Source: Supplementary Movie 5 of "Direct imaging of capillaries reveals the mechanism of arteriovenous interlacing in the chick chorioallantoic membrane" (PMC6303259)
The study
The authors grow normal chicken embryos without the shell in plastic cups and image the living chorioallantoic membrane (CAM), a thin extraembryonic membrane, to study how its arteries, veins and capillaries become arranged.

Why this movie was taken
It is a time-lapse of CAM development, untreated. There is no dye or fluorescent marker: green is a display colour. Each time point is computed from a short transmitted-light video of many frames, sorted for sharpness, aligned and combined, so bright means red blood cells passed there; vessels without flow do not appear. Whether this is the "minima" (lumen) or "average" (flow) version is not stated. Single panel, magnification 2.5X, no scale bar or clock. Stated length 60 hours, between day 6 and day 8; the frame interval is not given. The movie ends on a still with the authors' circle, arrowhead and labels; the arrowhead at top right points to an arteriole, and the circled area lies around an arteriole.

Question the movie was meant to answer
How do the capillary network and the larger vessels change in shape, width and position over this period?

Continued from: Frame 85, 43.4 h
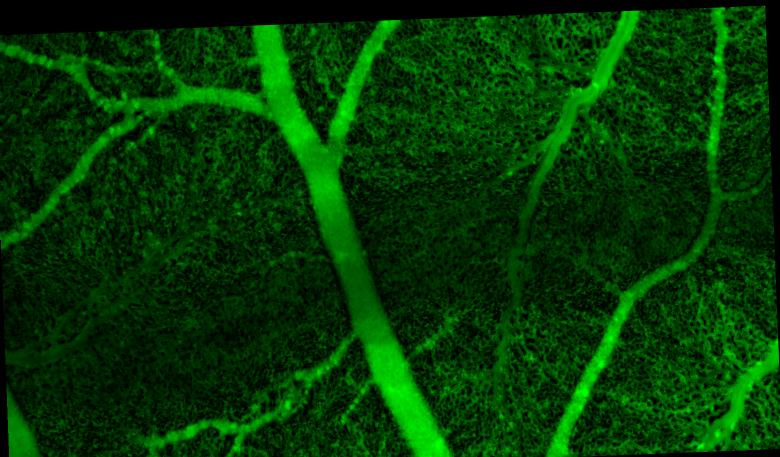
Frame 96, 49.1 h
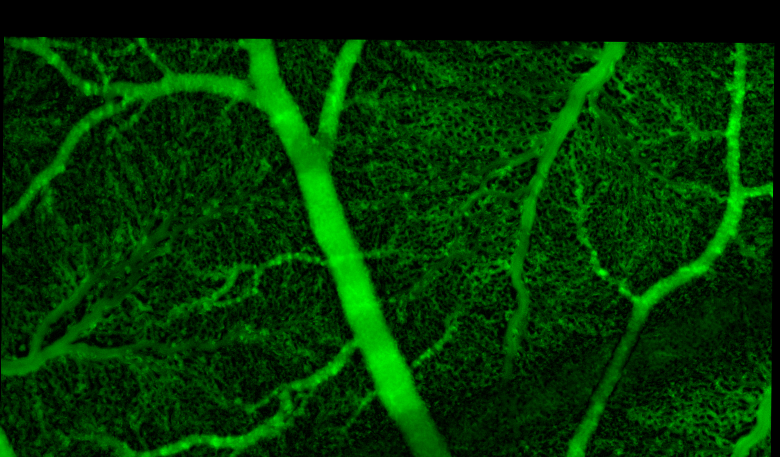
The opposing trees are branching into each other's territory at a finer scale while one branch changes calibre. The ragged, distal half of the side branch's upward route narrows by about a fifth near 44 h and stays slimmer through 47 h, while its part near the elbow does not narrow and the vessel below the elbow widens. The slim part also looks smoother, with short side stubs and bright beads. This fits a flat vessel rounding up as it leaves the capillary plane, although depth is not shown.

The bend twig passes the test left open at 43.4 h: from 44.5 h it keeps returning as a beaded channel, and by 49.1 h it arcs up beside the first smooth branch. Its far end fades into mesh with no visible direct join, so blood probably still crosses through capillaries. The forked twig on the central vessel also keeps its course.

The first smooth branch gains a tapering side branch toward the central vessel and, on its other flank, a faint fan toward the upward route. A short twig from that route recurs from about 44.5 h and points into the fan; a second, at the elbow, is clear only at the end. Across the central vessel, the outer vessel's smooth branch shows a third limb, although masking hides its onset. The tissue widens by about 8%, with dense mesh.

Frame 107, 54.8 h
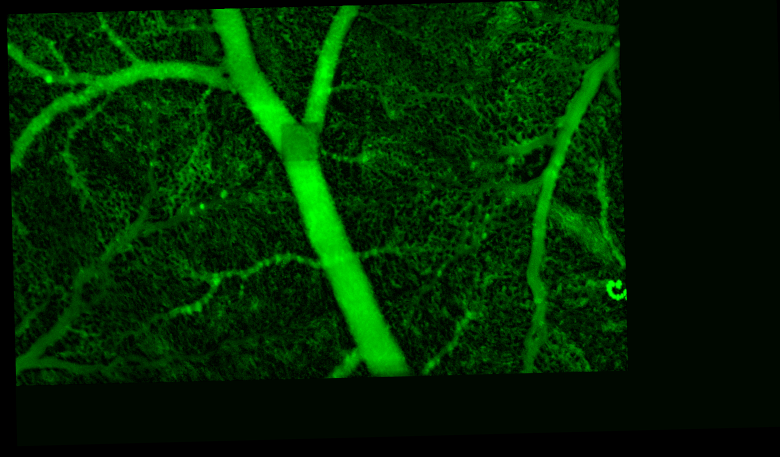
The opposing trees are consolidating some double channels while adding finer branches. The central vessel's middle twig, a loop around small islands at 49.1 h, becomes a single beaded stem that forks further out, clearest from about 52.8 h. Its channels have probably merged or one has lost flow.

Facing it, the upper limbs of the outer vessel's smooth branch look more like one stem, which divides toward the central vessel's outer twig. The third limb persists but is faint at the end, so I would not call it pruned.

The first smooth branch's two side roots toward the central vessel become broader stubs fraying into capillaries, while the fan on its other flank gathers into a few streaks by about 52 h. The bend twig becomes more continuous before leaving the view with the side branch. The diffuse patch beside it appears only at 54.8 h, so I would not call it a shunt.

New beaded twigs recur below the outer twig from about 51 h, and just below the fork and on its right arm from about 52 h, so they are more than momentary, though their outer ends still fade into mesh. The tissue widens by about 8% by 53.8 h, with dense mesh maintained.

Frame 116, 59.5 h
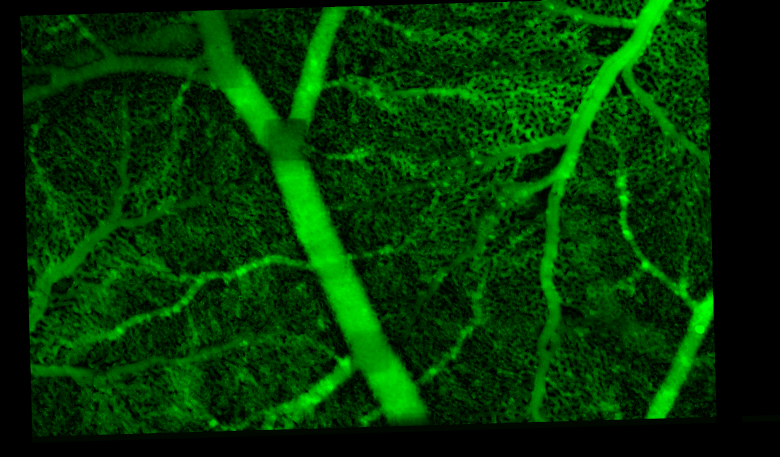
The opposing trees are extending into each other while the membrane keeps expanding, by about 6% between 55.9 and 59.5 h, with the mesh still dense. The fan on the first smooth branch's far flank has become a distinct smooth limb by 55.9 h, running into the side branch's territory behind the bend twig. Streaky capillaries have thus probably widened or merged into a new presumed venule. The bend twig is back in view, firmly joined to the side branch. The diffuse patch beside it has faded by 55.9 h and leaves no vessel, so it was not a lasting shunt.

From the opposite side, a beaded twig on the right arm of the fork lengthens toward the first smooth branch. That branch's lower side root continues as a faint, patchy limb past the tip of the central vessel's forked twig, which can itself be followed further into the mesh. Both trees are probably recruiting neighbouring capillaries. Near the smooth branch's far end a small island without flow persists, so its channels are not fully merged.

Toward the outer vessel, the middle twig's lower prong is longer and more continuous, and the third smooth limb beneath it returns clearly, so it was not pruned. The beaded twigs below the outer twig and the fork persist, though vessel types remain unproven.

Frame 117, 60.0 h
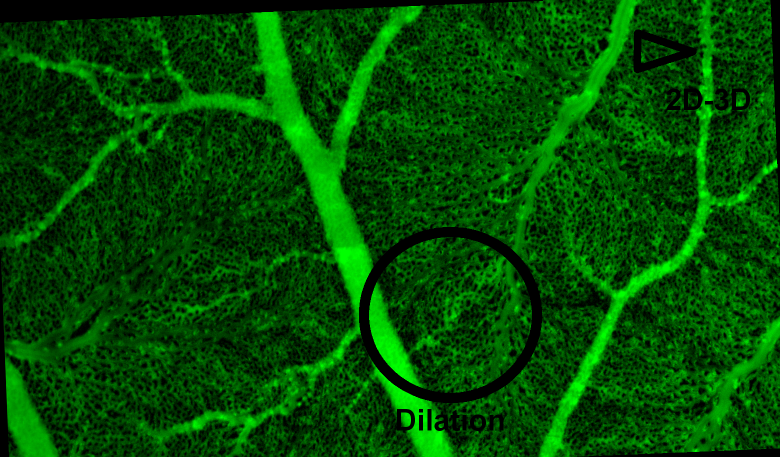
The system has not changed here: the closing still is an annotated copy of the 40.9 h image, so the apparent shrinkage of the membrane and loss of twigs is not regression. Fork and bend are about 30% closer than at 59.5 h, the side branch's elbow is back in view, the bend twig is a thin arc, and the outer vessel's smooth branch again splits around its island.

Set against 59.5 h, it sums up the remodelling. The authors describe the circled "Dilation" area as a domain swelling beneath an arteriole. It grows about 1.6-fold in area between 40.9 and 57.4 h, but neighbouring plexus grows by 1.6 to 1.8-fold, so the movie supports general expansion more than swelling confined there. Within it, the forked twig is a patchy path and the first smooth branch's tip a streaked bundle; by 59.5 h both are clearer vessels, consistent with capillary paths widening.

The arrowhead marks the side branch's upward route as an arteriole, so its tree, including the central vessel, is probably arterial and the smooth branches venous. "2D-3D" is the authors' term for this arteriole leaving the capillary plane, its sawtooth side branches becoming vertical chimneys. Its distal narrowing near 44 h fits that, but depth is not shown.

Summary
The CAM exchanges gas through a flat capillary plexus supplied by arteries and drained by veins. Moving red cells reveal only its perfused channels. At 0 h the plexus was already dense, and several vessels dissolved into it. From 3 to 15 h the central vessel, probably arterial, developed beaded side branches along favoured capillary paths, while smooth branches, probably venous, entered the gaps from the opposing trunk, the first by 4.1 h. From 16 to 30 h branch stems settled before their tips; the lower side branch kept two routes, and the first smooth branch changed from streaks into a clearer shaft. From 33 to 60 h the same pattern appeared toward the outer vessel, and finer twigs filled the gaps, including one at the side branch's bend from about 32 to 34 h. Near 44 h the distal part of the upward arteriole narrowed, and by 55.9 h the first smooth branch had a new limb toward it. The membrane expanded throughout, fastest early, to roughly 3.5 times its initial linear size, while its mesh stayed dense. Flow probably widened some capillaries into branches, although flow was not measured. Dark bands masked tissue repeatedly, and the closing still is a copy of the 40.9 h image.

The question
The movie answers this partly. Shape and width: some capillary paths become continuous, wider branches, as between 0 and 14.5 h for the side branch and between 23.3 and 39.8 h for the smooth branches and outer twigs. The central vessel widens by about half between 11 and 58 h, less than the tissue's roughly 2.4-fold stretch. The upward arteriole's distal half instead narrows by about a fifth near 44 h. The plexus stays dense although the tissue area grows about tenfold, so capillaries must be added in large numbers, but single additions are not resolved. Position: established vessels move apart with the membrane, and new branches fill the territory between opposing ones, giving the alternation seen at 39.8 and 59.5 h. The authors' arteriole label supports arteriovenous interlacing. The circled domain expands no more than its surroundings after 40.9 h. Flow direction, cause and depth remain unproven.

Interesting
First, probable arterioles look beaded, whereas probable venules look smooth and receive long, parallel capillaries (23.3 and 39.8 h). The authors describe sawtooth in-plane collaterals on arterioles that turn into vertical chimneys as the vessel leaves the capillary plane; the beads and the narrowing near 44 h may be that process. I am moderately sure of the pattern, less of its cause. Confocal depth stacks through the arteriole, with velocity mapping, would test it.

Second, small islands without flow persist inside forming vessels, notably in the outer vessel's smooth branch (37.2 to 39.8 h). Other CAM imaging describes vessels forming by coalescence of capillaries and removal of the tissue pillars between them (PMC8669669), which these islands resemble; new splitting remains possible. I am confident that they persist, but not of their origin. Repeated high-resolution imaging with an endothelial label would show whether pillars shrink or form.

Third, the bend twig arcs beside the first smooth branch without a visible direct join (49.1 h). Pressure differences or arterial-venous repulsion might prevent shunts. This is tentative, because a join at another depth could be missed. Injected dye would reveal shunts; locally blocking flow or Eph signalling would separate the causes.

